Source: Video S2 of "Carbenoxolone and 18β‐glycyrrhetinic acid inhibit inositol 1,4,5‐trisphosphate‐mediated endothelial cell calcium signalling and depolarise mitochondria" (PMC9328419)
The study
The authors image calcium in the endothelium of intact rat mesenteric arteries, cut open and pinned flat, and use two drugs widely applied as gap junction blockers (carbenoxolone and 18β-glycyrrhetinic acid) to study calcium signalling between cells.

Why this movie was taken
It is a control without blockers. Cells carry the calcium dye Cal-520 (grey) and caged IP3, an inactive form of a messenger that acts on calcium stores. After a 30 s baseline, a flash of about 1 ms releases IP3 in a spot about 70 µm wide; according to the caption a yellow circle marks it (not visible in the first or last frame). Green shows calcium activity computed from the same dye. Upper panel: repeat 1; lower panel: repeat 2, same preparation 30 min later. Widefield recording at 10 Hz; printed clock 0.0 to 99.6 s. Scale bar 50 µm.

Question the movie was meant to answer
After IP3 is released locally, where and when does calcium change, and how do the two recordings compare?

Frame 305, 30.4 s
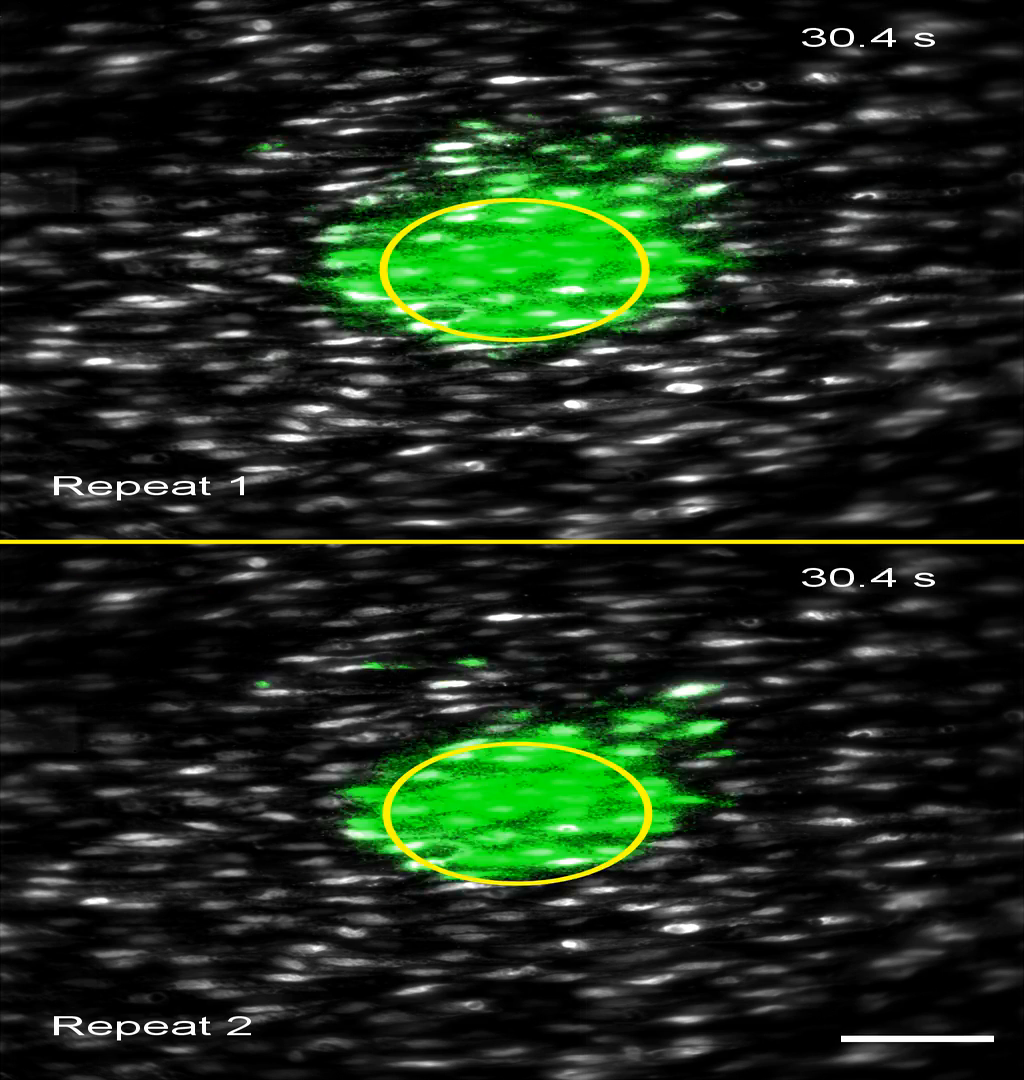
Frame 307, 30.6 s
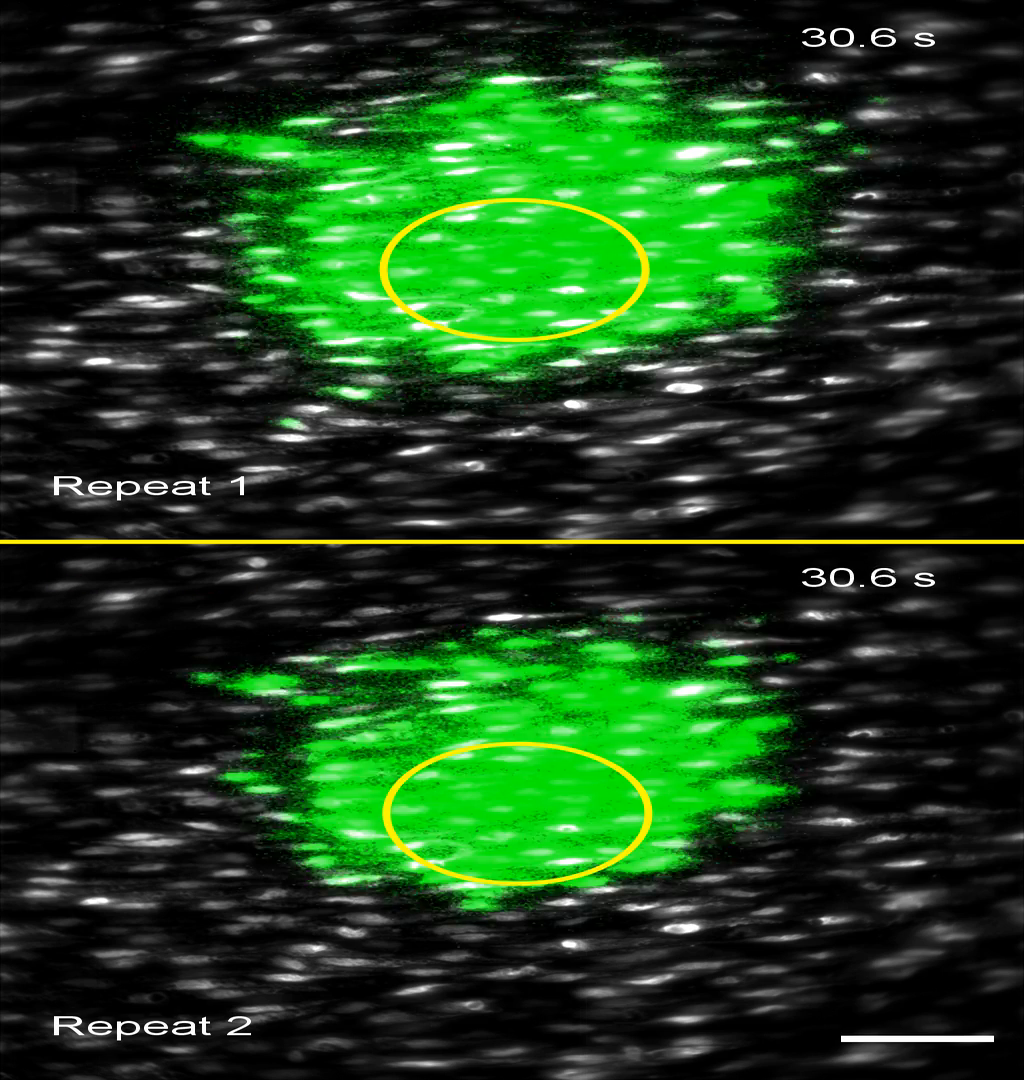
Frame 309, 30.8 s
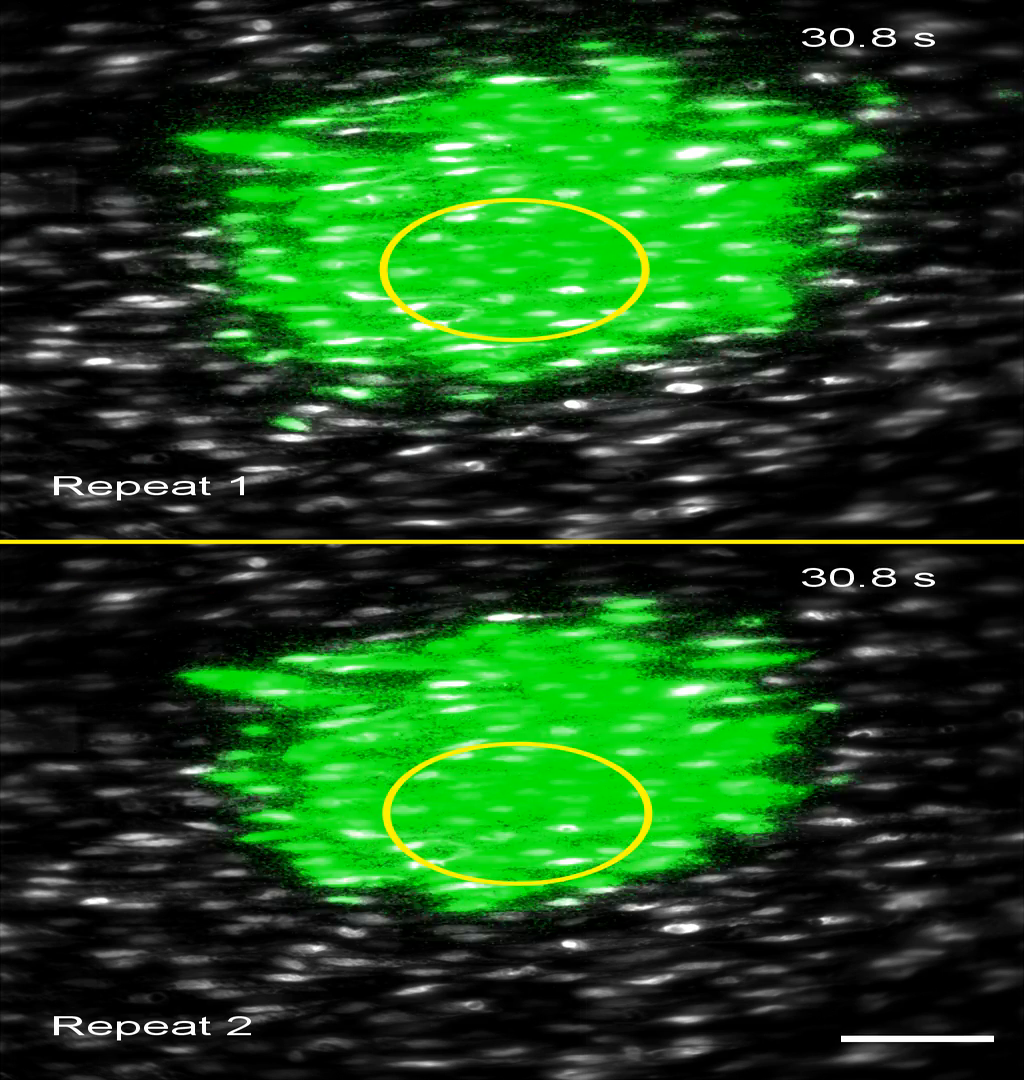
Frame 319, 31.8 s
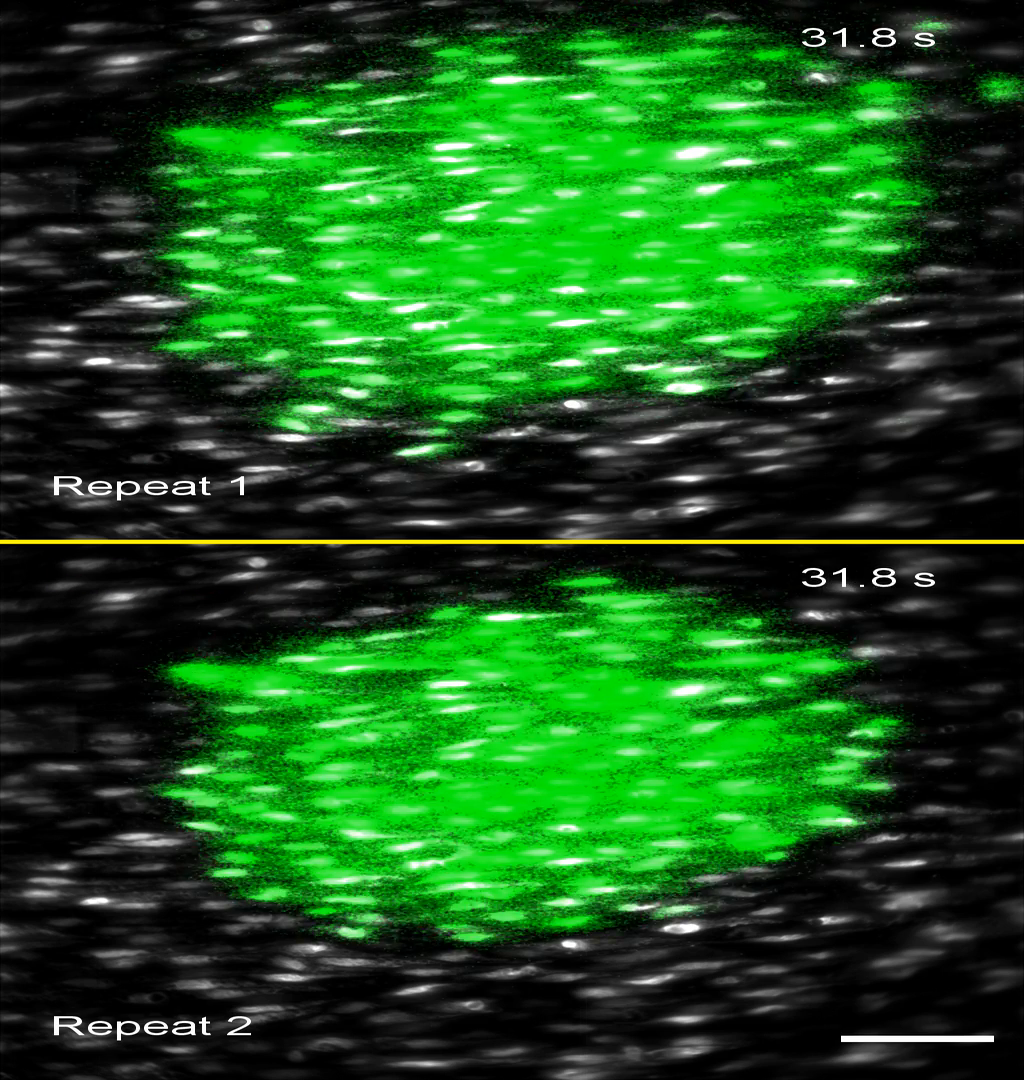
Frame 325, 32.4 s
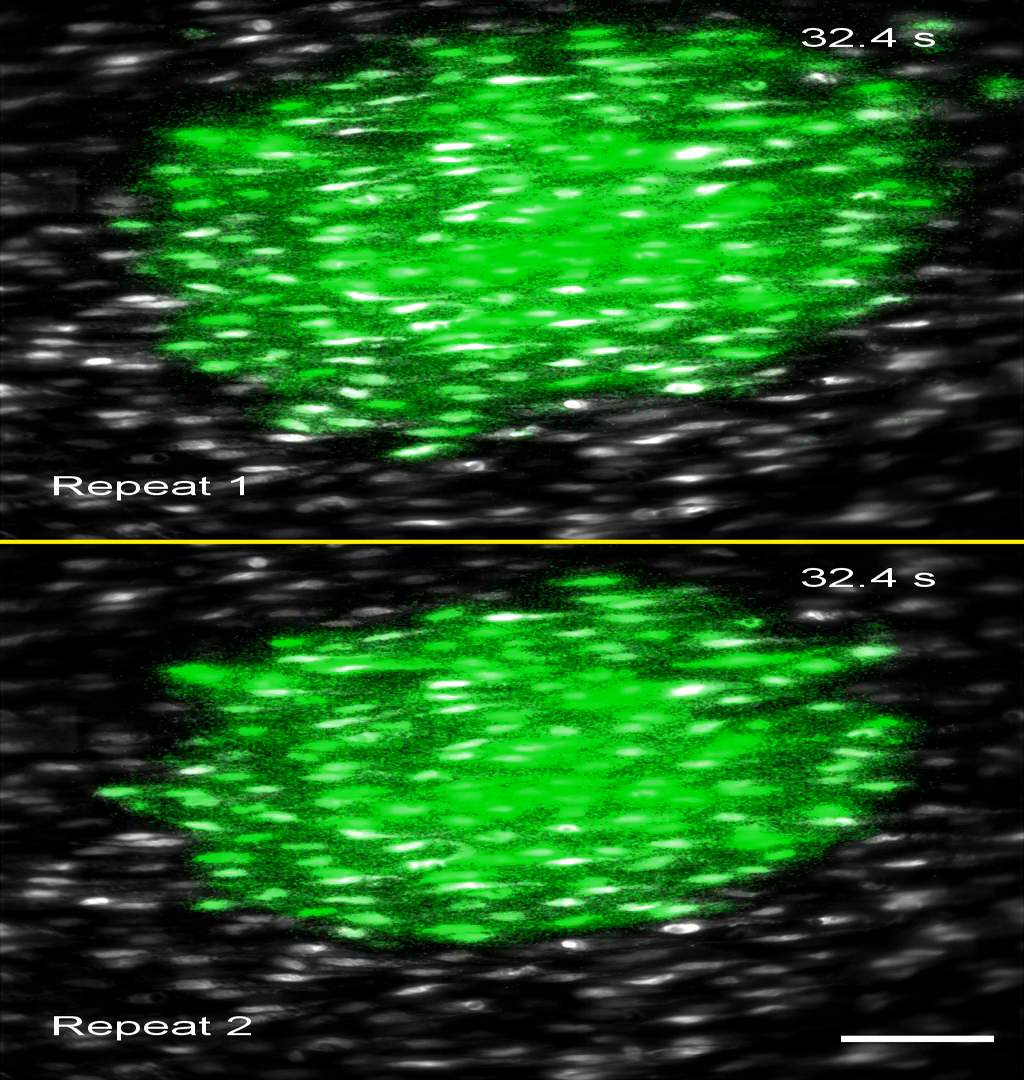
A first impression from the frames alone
After correcting the aspect ratio, the early response is nearly round although the cells are elongated. Seen: the target, described as a circle, is drawn about 1.9 times wider than tall, so the display is probably stretched along the cell axis. With that correction the active area is close to round: repeat 1 at 30.8 s is about 230 by 240 display-width units, and at 32.4 s about 290 by 290; repeat 2 at 30.8 s is about 220 by 220. The cell bodies remain elongated after correction. Inference: a relay with equal delay per cell should run faster along long cells, because fewer borders are crossed per micrometre. A round front suggests a signal indifferent to cell geometry, such as scattered light or an extracellular mediator, or coupling that happens to compensate. Distances measured across the cells with an uncorrected scale bar would be too short.

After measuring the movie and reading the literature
Round calcium spread across elongated artery cells
Once the movie's 1.9-fold sideways stretch is removed, the calcium patch is on average about as long as it is wide although the cells are elongated, but it is off-centre, its cause is untested, and the same group has already described such spread as approximately circular.

The cause of the roundness cannot be tested with these files, and one test went against the simplest reading, so both come first. No beam profile, rotated artery or border stain is available. When the early spread is split in two, the side towards the top of the image and the side towards the bottom behave differently.

What is seen: the movie is squeezed. Each panel is about 1024x538 pixels, the camera is square, and Fig. 3 prints the field square with a true circle. The ring becomes 88x89 um when corrected, and the scale bar holds only horizontally. The corrected patch is nearly as long as wide, 236x230 um in repeat 1 and 221x200 um in repeat 2 at 30.8 s. Mean radius along and across differs by at most 13% in 4 of 4 recordings from three fields. Against a perfect disc, later bounding boxes are wider than tall in 3 of 4, and all four patches reach 1.4-2.0 times further up than down.

Cells are elongated, and their centres are 2.3-3.2 times further apart along than across. If each border cost the same delay, spread should be that much faster along cells. Over the whole response it is not: the ratio is 1.02-1.10 in 4 of 4. Starting from the measured first patch, all four ranges also lie below 2.3. But this comes from the upper half, 0.5-1.0 in 4 of 4. The lower half gives 0.8, 1.8, 3.8 and 2.3, and only one of four ranges excludes 2.3. Roundness is therefore partly an average of opposite biases. I do not claim a direction-blind front.

What is inferred: a round flash with an upward-skewed skirt of light shapes the first 0.2-0.4 s, and a cell-to-cell relay follows (about 50%). The shared displacement and the ~165 um/s start in both repeats fit this; the other two recordings start at 60-80 um/s, which does not need it. Later work by the group supports a phospholipase C-dependent relay that does not need gap junctions. The first reader's leap to scattered light or an extracellular mediator is thus only partly supported.

The source paper plots the undistorted patch and four-direction kymographs without discussing shape. The same group states that the spread is 'approximately circular' and radial. The observation is real and repeats, but is already known. What remains is a caution about the movie's vertical scale, and a weak hint that uneven light hides a cell-shape effect.

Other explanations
1. Relay limited by transit through cytoplasm rather than borders, without a light skirt (~20%). For: published 70-73 um/s is ~0.2-0.3 s per 15-20 um. Against: does not explain the shared upward displacement, nor lower-half q of 1.8-3.8 in 3 of 4.
2. Light skirt alone, no relay (~15%): dimmer light gives later onset. For: deceleration, shared displacement. Against: the group's later work curtails spread by local phospholipase C block, and by PI4-kinase inhibitors that spare the spot response.
3. Extracellular mediator (~8%): would be isotropic; ordinary diffusion hardly covers 33 um in 0.2 s unless far above threshold (inference). Not tested.
4. Gap-junction diffusion with compensating coupling, or other (~7%): Gap27 and 18alpha-glycyrrhetinic acid left the wave intact in later work.
Equal delay per cell as the only rule for the whole early patch is disfavoured, but not excluded for the lower half (3 of 4 ranges include 2.3) or for the later fringe. Out-of-focus blur contributes to both mask and per-cell signals and is not separated.

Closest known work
Nearest: PMC9170162 (opened by passage), same group and uncaging method: the wave 'expanded outward from the photolysis site in an approximately circular pattern' at approximately constant speed. Same observation. Left over here: a numerical comparison with cell spacing, the movie's scale error, and the upward displacement.
PMC12243451 (opened): radial spread, 73+-7 and 70+-13 um/s, needs phospholipase C, unaffected by Gap27. Passages read do not relate shape to cell elongation.
PMC6341391 (opened by passage): same lamp type; UV flash without caged IP3 gives no response.
PMC9328419: source paper, opened.
PMC13738708 (search opening only): laser-injury wave that slows and stops at about 197 um; different trigger.

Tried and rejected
Two early spacing tests disagreed with the final one: Delaunay neighbours gave along/across 0.95-1.03 and peak-based pair correlation 0.38-0.51. Rejected because several brightness peaks fall in one body and Delaunay links change when stretched; whole-body segmentation gave 2.0-2.7 and an independent even-spacing test 2.3-3.2, both rising when points were stretched. Non-overlap of elongated bodies contributes to both, so true cell borders remain unmeasured.
Single-cell footprints: n = 1-2, unused. The grey channel dims after the flash, so timing rests on the processed green overlay at 0.2 s steps. The drawn ring contaminates onset pixels at its rim. 'Direction-blind fast phase' was dropped after a check. Bootstrap ranges treat neighbouring bodies as independent and are probably too narrow.

